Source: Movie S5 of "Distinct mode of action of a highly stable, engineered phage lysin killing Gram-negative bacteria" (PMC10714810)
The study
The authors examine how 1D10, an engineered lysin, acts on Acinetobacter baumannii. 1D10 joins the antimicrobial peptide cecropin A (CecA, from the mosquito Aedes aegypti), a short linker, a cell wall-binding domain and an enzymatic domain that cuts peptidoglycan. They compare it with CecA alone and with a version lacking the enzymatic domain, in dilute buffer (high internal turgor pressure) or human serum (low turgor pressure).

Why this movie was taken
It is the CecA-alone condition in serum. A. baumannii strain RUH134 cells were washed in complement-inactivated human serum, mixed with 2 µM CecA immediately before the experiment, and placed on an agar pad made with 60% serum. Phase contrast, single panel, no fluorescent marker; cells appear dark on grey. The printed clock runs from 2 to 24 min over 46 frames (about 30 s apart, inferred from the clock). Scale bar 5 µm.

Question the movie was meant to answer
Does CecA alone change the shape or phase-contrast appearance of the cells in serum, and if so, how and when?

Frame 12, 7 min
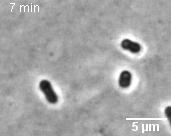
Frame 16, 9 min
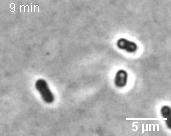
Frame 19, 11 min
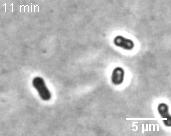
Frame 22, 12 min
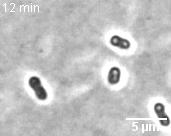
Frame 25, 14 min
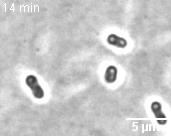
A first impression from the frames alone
Reversible, cell-by-cell phase change: pale, dark-rimmed centres with brighter haloes appear, peak and fade without lysis. Seen: dense interiors gain pale centres from about 6.5-7 min in the first cells and about 12 min in the longer pair. Each cell's halo strengthens with its own centre, and both fade by 24 min. Known: simple leakage lowers optical density and should weaken a halo, while very dense cytoplasm can reverse phase contrast. Inference: CecA opens the inner membrane, the cytoplasm condensing first and losing optical density later. A rise and then a fall in density would be a two-stage response to a peptide usually described as simply permeabilising. Leakage, water re-entry and recovery remain open for the second stage.

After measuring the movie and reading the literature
Dying bacteria turn pale, then dark again
In human serum, all seven tracked Acinetobacter objects (single cells or pairs, three movies) treated with cecropin A or one of two fusion proteins turned pale in the centre with a stronger halo, each at its own time, and six of the seven then lost more than three quarters of that change within the movie without bursting; the cause is untested.

What could not be tested comes first: there is no untreated serum movie, focus stack, permeability dye or calibrated phase image, and the buffer movies end early. The cycle is seen; its cause is inferred.

When cecropin A opens a Gram-negative cell one expects the contents to leak and the image to fade. Here each dark cell gains a pale, dark-rimmed centre and a stronger halo, peaks, then darkens again without bursting.

The movie needs care. Its background rises from 147 to 201 and falls to 181, clipping the halos, and raw halo flux even falls as centres pale. The shift looks additive, since the rim stays 114-128 levels below background. After subtraction, centre contrast goes -132 > -75 > -120 and -133 > -70 > -118 in two objects and -131 > -103 > -111 in the longer pair, which has undone only 29%. Unclipped halo area follows each cell's own centre (r 0.80-0.86).

With the two fusion proteins in serum, four of four objects go from black to 0.62-0.87 of background and back to 0.02-0.16, with halo flux up 1.45-1.69 fold and ending at 1.03-1.19 of its start. Across three serum movies 7 of 7 objects rise and 6 of 7 undo more than three quarters. One cell peaks while its neighbour re-darkens, which argues against focus or display drift. In buffer 0 of 7 objects fall, but several are still rising at the end; serum-specificity is open. Untreated stills stay dark to 17 minutes.

A generic phase-contrast model says density loss or defocus weakens the halo, moving material to the rim leaves it flat, and more total optical path gives both signs together. Shrinkage at constant mass raised the halo only 4-10% in an incomplete run. So stage one is unlikely to be simple leakage, as the first reader argued; whether material also enters is uncertain. LL-37 gives a precedent in E. coli, but CecA in buffer gained only about 9% halo, against large uptake there.

The fall may be re-swelling, loss of macromolecules or collapse; the movies cannot say. Depolarisation holds to 60 minutes in NaCl buffer without serum, against recovery.

The paper reports a 'gradual change in phase contrast', read as redistribution. Its stills stop at 17 minutes; C and F hint at the return without comment, and the Fig S2 plot could not be viewed. What remains new is the fall, its timing and the coupled halo. I found no report of it, though the cited E. coli cecropin A study was not available to read.

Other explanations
1) Focus drift, about 5%: neighbours are at opposite stages at once in S4; in the model defocus pales the centre but weakens the halo. No focus stack exists to test it directly.
2) Display or illumination drift as sole cause, <5%: real in S5 but additive; the cycle recurs in S4/S7 on steadier backgrounds (121-127; 129-146).
3) Simple leakage from the outset, about 7% for stage 1: in the model it weakens the halo; fully open for stage 2.
4) Redistribution to the rim (authors' wording) or condensation at constant mass, about 20% as sole cause: model gives a pale centre with flat or slightly raised halo. Fits CecA in buffer (S3); fits the S4/S7 halos poorly.
5) Peptide or solute uptake: possible, since LL-37 reaches about 90 mM in E. coli; not tested for CecA. Serum protein is not required for the rise, which also occurs in buffer.
6) Recovery of live cells, about 5%: no growth or division seen by eye.
7) Later collapse or reshaping in stage 2: S4/S7 cells look lumpy late on; open.
8) Serum-specificity being only a matter of time: open. Buffer movies end too early, and serum differs from buffer in salt as well as protein.

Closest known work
NEAREST: PMC10714810 (source, opened): same cells; the rise is reported as a phase change. Left as new: the later fall, its cell-by-cell timing and the coupled halo. PMC6338858 (opened at matched passages): LL-37 on E. coli; gradual shrinkage, about 10^8 peptides enter (~90 mM), cytoplasm rigidifies, peptide persists after rinsing; no phase-reversal cycle in passages read. PMC6737244 (opened at passages): cathelicidin on V. cholerae; cells shorten 10-20% and lose contrast with blebs; one-way with extrusion. PMC11774018 (opened at passages): LL-37 on E. coli on pads, asynchronous peptide translocation; no intensity cycle in passages read. PMC9181539 (opened at passages): refractive index and dry-mass density of E. coli fall after photodynamic treatment; before/after only. PMC6298785 and PMC4032720: found, not opened. The E. coli cecropin A single-cell study cited by the source (its ref 14) was not found in open text, so it was not read and could contain a similar change.

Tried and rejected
Raw halo ratio and flux in S5: went against the finding (halo appears to fall as centres rise); rejected because the raised background lowers the clipping ceiling, and replaced by halo area above background+45. Focus and display drift as sole cause: rejected by neighbours at opposite stages. Modelled rim redistribution, constant-mass condensation, index loss and defocus: only total phase gain gave the S4/S7 halo size; a check stopped on an error, so 15-25% transmission was not completed for constant mass. At 25% transmission a cell starting at index contrast 0.05 should first darken with rising phase; clipped black starts in S4/S7 hide whether this happens. Thresholded widths: only supporting, biased by halo. Serum-only claim: narrowed, as buffer movies end at 12-20 min. Literature limited to open titles/abstracts (10 searches).

